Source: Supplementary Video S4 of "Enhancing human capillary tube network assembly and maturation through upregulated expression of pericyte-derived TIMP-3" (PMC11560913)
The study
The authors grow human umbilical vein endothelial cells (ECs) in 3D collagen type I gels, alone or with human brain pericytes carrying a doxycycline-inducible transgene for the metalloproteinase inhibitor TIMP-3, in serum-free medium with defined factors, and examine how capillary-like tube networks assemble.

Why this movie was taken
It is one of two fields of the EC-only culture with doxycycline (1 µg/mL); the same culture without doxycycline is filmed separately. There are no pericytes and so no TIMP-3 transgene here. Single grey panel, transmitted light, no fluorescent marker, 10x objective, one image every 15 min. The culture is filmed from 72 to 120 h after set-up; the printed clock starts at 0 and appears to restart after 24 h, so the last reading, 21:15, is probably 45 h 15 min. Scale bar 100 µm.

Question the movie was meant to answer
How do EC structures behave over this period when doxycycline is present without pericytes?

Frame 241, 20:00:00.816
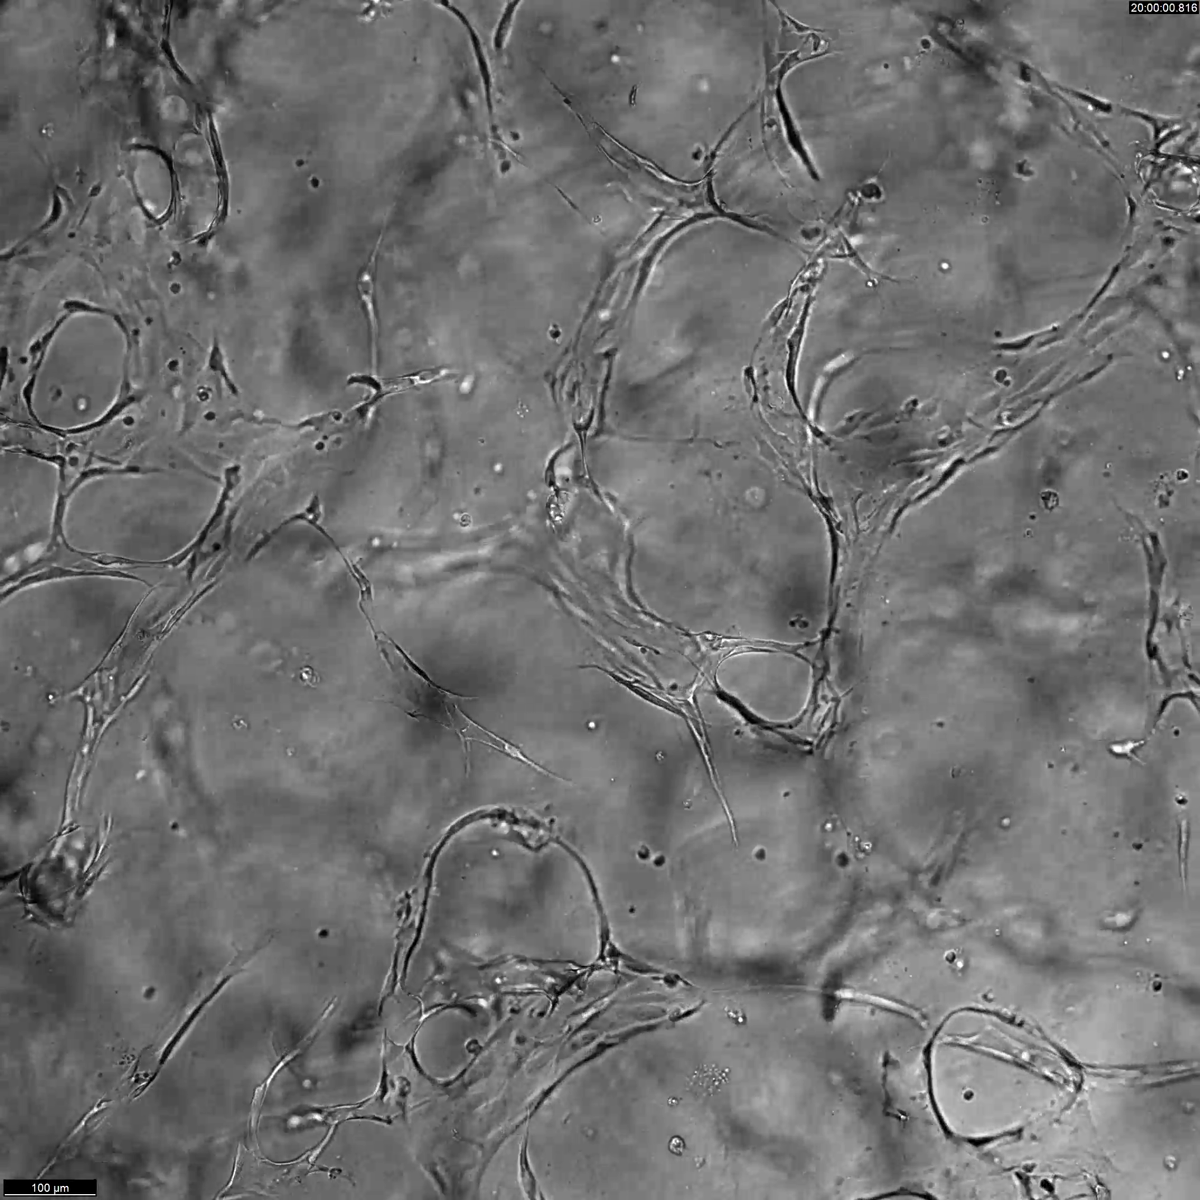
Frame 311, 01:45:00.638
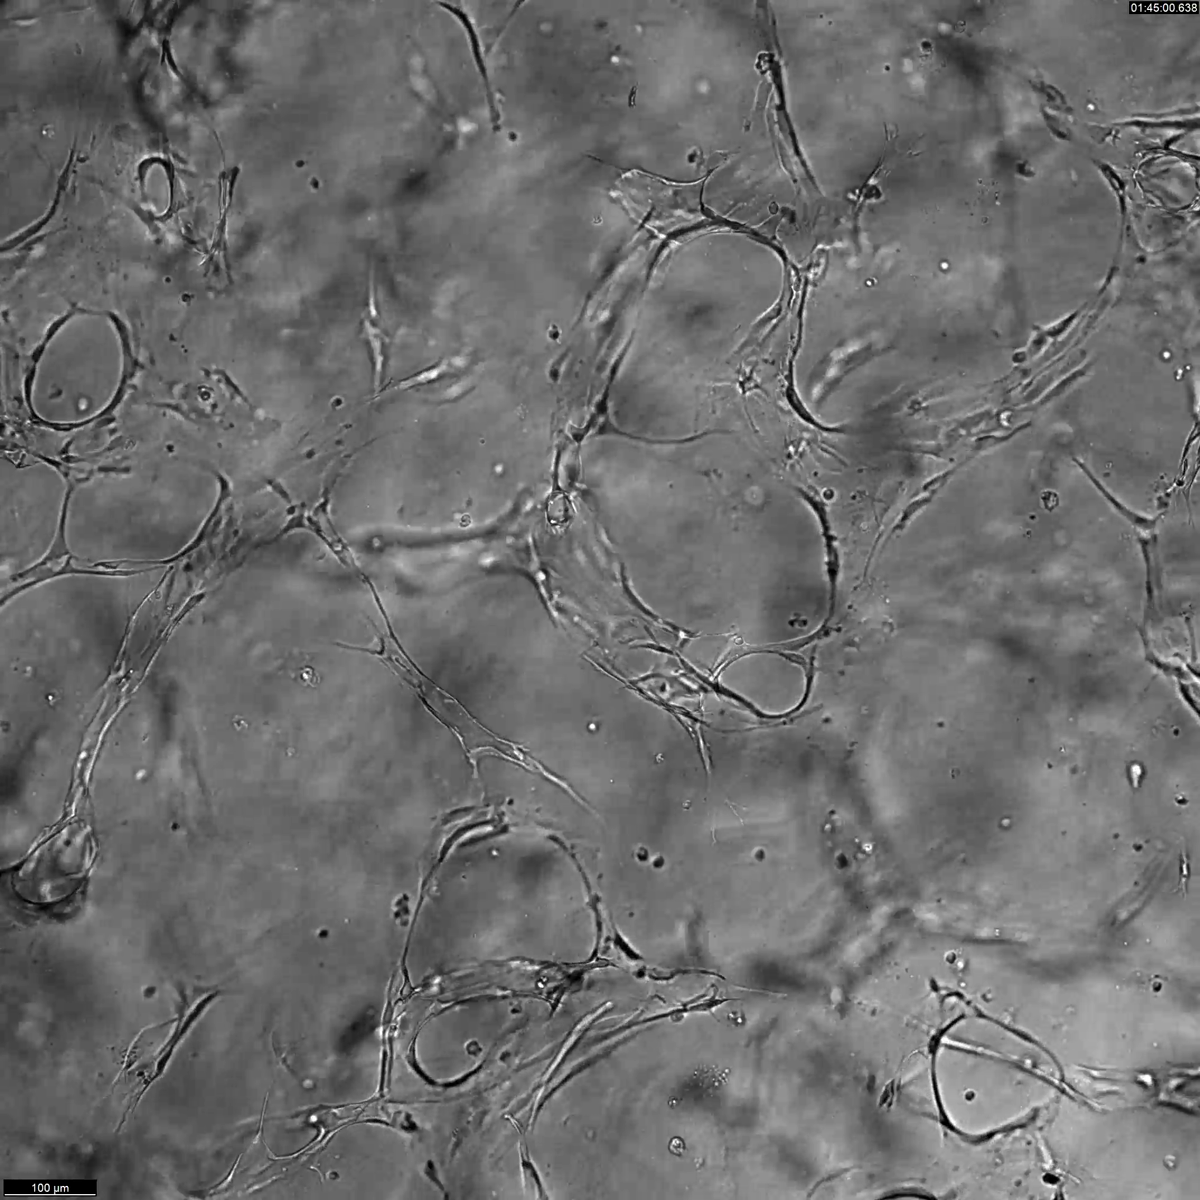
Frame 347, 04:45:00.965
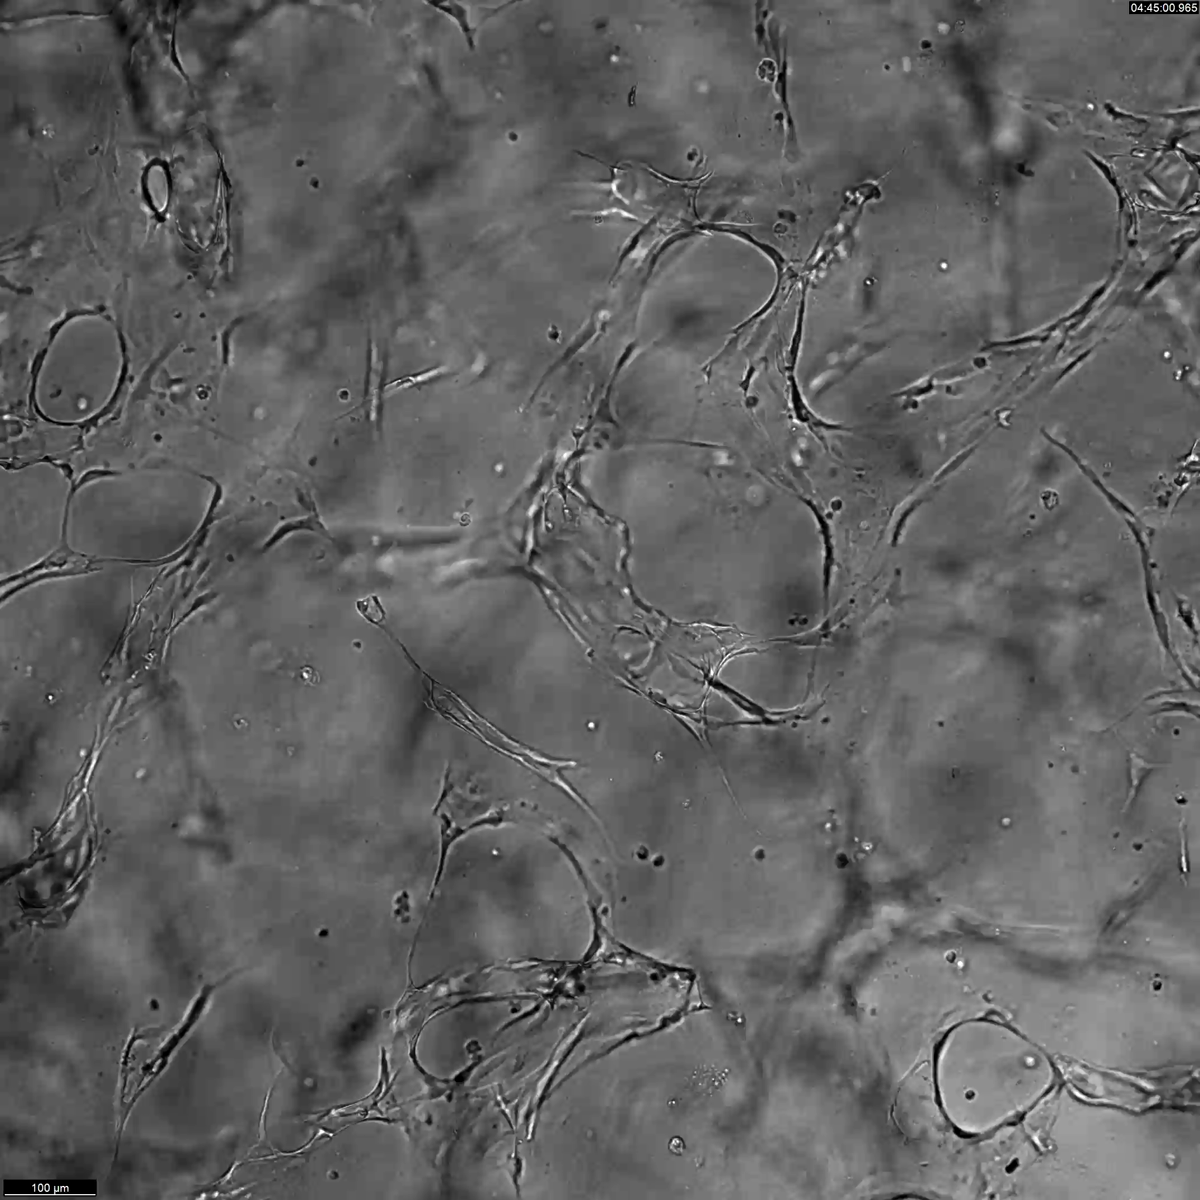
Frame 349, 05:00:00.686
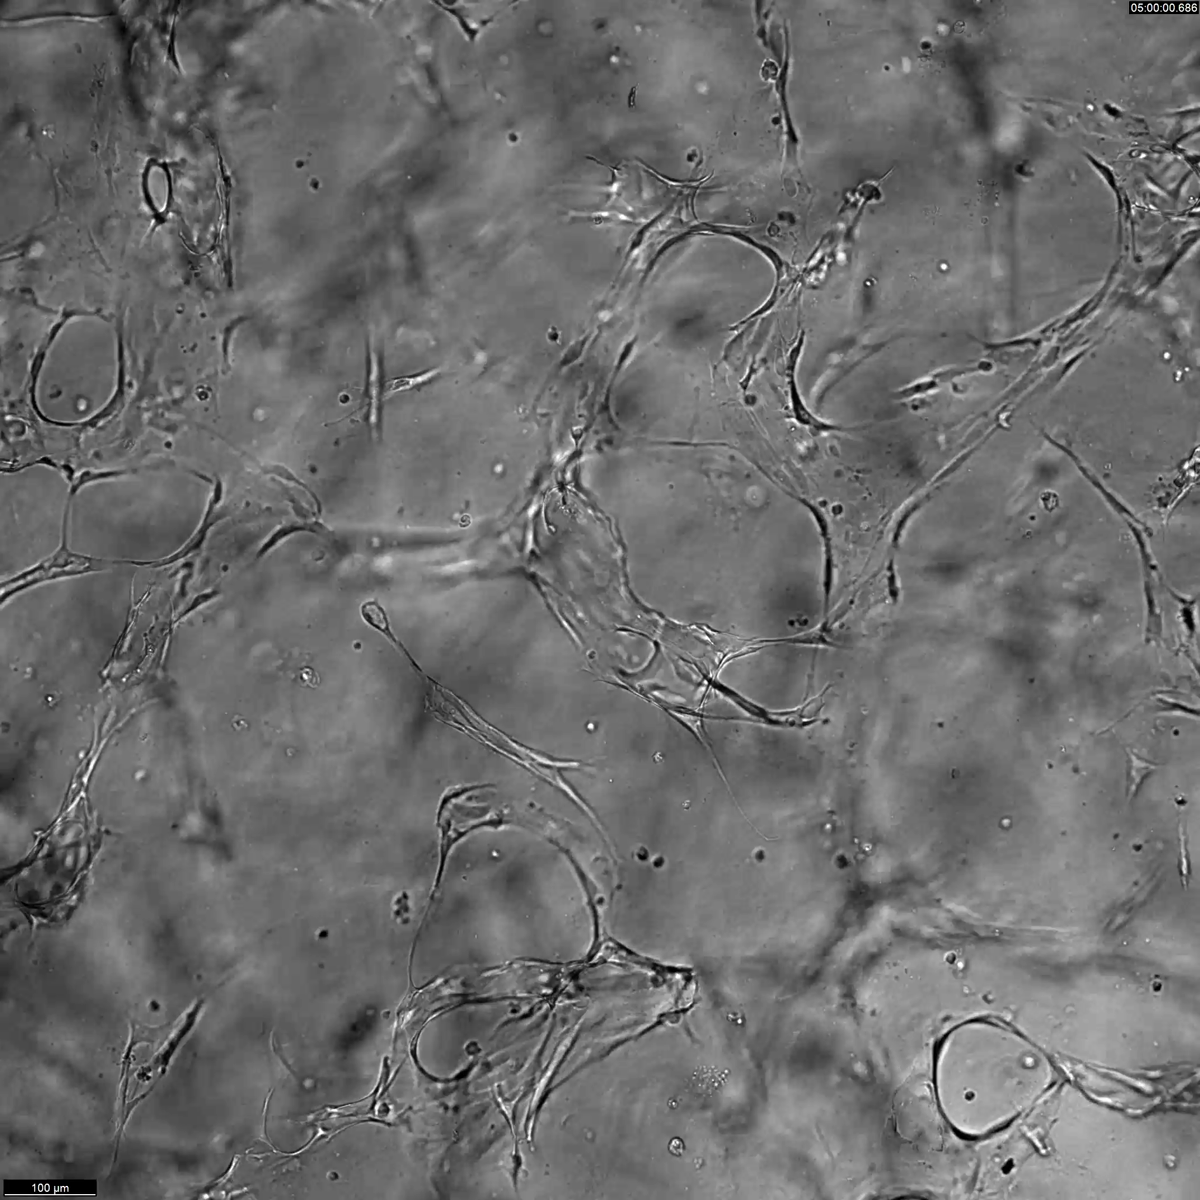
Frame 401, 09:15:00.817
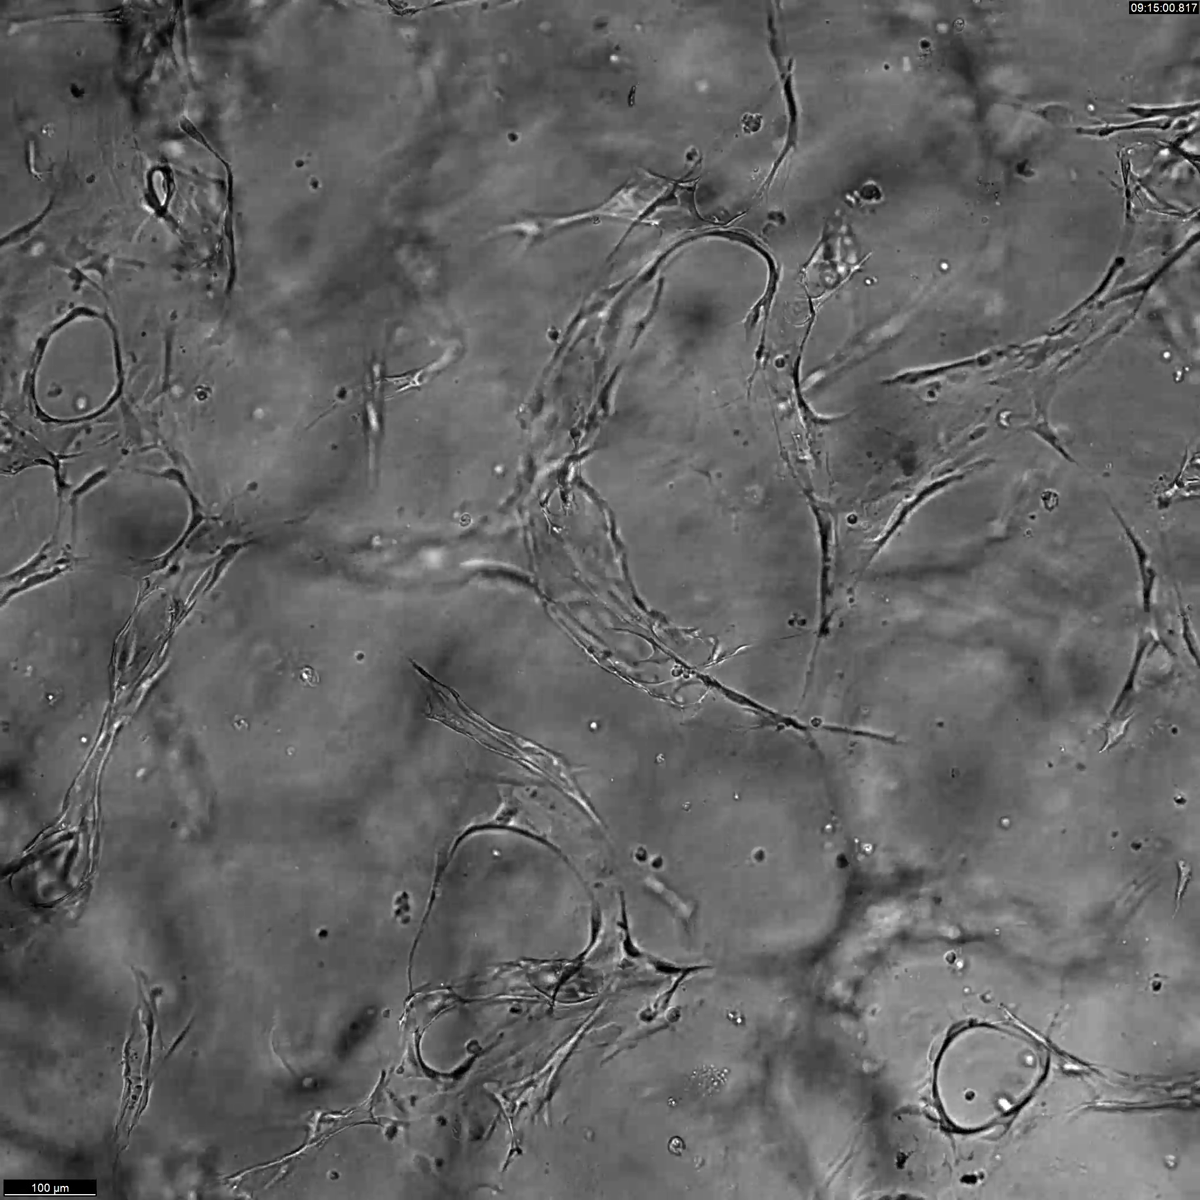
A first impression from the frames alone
A multicellular branch point outside the focal plane condenses into a thick node with a bright core. Faint blurred strands converge into a Y-shaped junction around frame 218. It becomes a broad curved segment by about frames 342-401 and ends as a compact node with a bright centre and dark margins. While in-plane thin links keep failing, this structure seems to gain mass or width. Inference: it could be a widening tube whose lumen refracts light, as expected of endothelial-only cultures without pericytes, or a compacting cell aggregate. Drift toward or away from focus could change brightness, but nearby fixed dots stay sharp.

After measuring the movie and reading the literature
A blurred capillary junction widens rather than condenses
In a gel of blood-vessel cells without supporting pericytes, one out-of-focus tube junction more than doubles in apparent width over a day, which fits the tube widening already reported for such cultures, although a cavity inside it was not shown.

The tests that would settle this, optical sections and a lumen or nuclear marker, do not exist for this movie. What follows concerns one junction.

Without pericytes, endothelial tubes in collagen are expected to widen and shorten. The first reader saw a blurred junction at the lower right apparently condense into a thick, bright-cored node, and proposed a widening tube or a clump.

The structure is real. Blurred strands are present from the first frame; a three-armed junction is clear by 16-26 h and a bright-cored, dark-edged node by 39-45 h. Across its upper part the bright core grows from 19 to 55 um and the dark-margin spacing from 49 to 89 um between 19 and 43 h, with scatter, while contrast rises from 0.18 to 0.66. The lower part also widens. "Condenses" is therefore wrong.

Focus drift of the stage is unlikely: each image is shown three times, and fixed dots stay within about 3 px and keep their contrast over this period, although four of seven lose 7-32% over the whole movie. One edge of the core stays sharp, but the other broadens for several hours, so movement of the structure in depth is not excluded.

Other movies give limited support. In 1 of 5 opened, Video3, one similar oval, partly in focus, grows from about 21 to 54 um. An unselected count goes against a general claim: here only 3 of 21 bright patches widened more than 1.5-fold, and the proportion in a co-culture with narrowing tubes was 5 of 40. Many such patches are gaps, edges or debris. Bright-patch growth alone therefore does not show a lumen, and I make no claim about how common this event is or that it needs the absence of pericytes.

For this junction, widening of a multicellular tube remains most likely (about 65%). Apparent widening is seen; a lumen, matrix removal, cell number and cause are untested. Depth change and a solid aggregate are live rivals.

The paper already describes Videos S1-4 as branching but widened tubes and gives a mean of 35.5 um for this condition. Its stained images show broad junctions of this kind. A review states that tubes of endothelial cells alone progressively widen and shorten. What is left is one junction's time course. That junctions take up cells from failing links is a guess without evidence. Interest is low.

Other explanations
(1) Depth change of the structure within the gel, about 0.17. For: always out of focus; one edge broadens to 23 um at 37 h; bright patches also widen in co-cultures. Against: plain defocus should broaden both edges and lower contrast; approach to focus should sharpen texture; neither is seen. Fixed dots exclude stage refocus only. (2) Solid or contracting cell aggregate without lumen, about 0.13. For: arms become less visible, dark irregular patch at the lower end, thin links failing nearby. Against: profile widens and the bright core enlarges; a defocused clump could look bright too, so not excluded. (3) Tubes at different depths moving into overlap, or a bright gap between strands read as a core, about 0.05. For: gaps also give bright patches. Against: two margins diverge continuously.

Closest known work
Nearest: PMC11560913 (source, opened): same culture, widened EC-only tubes and broad junctions at 120 h; differs in giving end-point averages. PMC9441561 (opened, passages): review stating that EC-only tubes progressively get wider and shorter without pericytes, in MT1-MMP-made tunnels; same direction, no single-node series. PMC11767722 (opened, passages): HUVEC lumen networks over weeks under perfusion, total lumen area first rising then falling; differs in gel and flow. Left as new: only a time course of one blurred junction, which is not a new phenomenon. PMC11219904, PMC3877341, PMC2391116 and PMC10706262 were seen as search openings only, not opened.

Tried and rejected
Forward unselected patch tracking, wider than 1.5-fold from 20 to 44 h: V4 3/21, V3 1/25, V1 2/17, V2 1/24, V5 4/39, V7 5/40; narrower: 3, 7, 4, 4, 4, 11. Backward: wider V4 9/31, V3 2/21, V1 4/19, V2 2/18, V5 13/53, V7 19/55; backward counts are biased towards growth because they start from late, large patches. The metric does not separate EC-only from co-culture. Inspection of a chosen dozen sites, including the node itself, showed that many such patches are gaps, edges or debris. Total bright-patch area also rose in Video5, 26,889 -> 62,997 um2. Band contrast of the node box rose 12.8 -> 22.1, but mixes size with contrast. The left out-of-focus tube gave unstable automatic widths. A first kymograph script returned nothing. The blank-box texture rose late (0.079 -> 0.156) and was not used as a focus control. The Video3 edge widths were erratic (right edge 6-30 um), so its measured width is approximate.

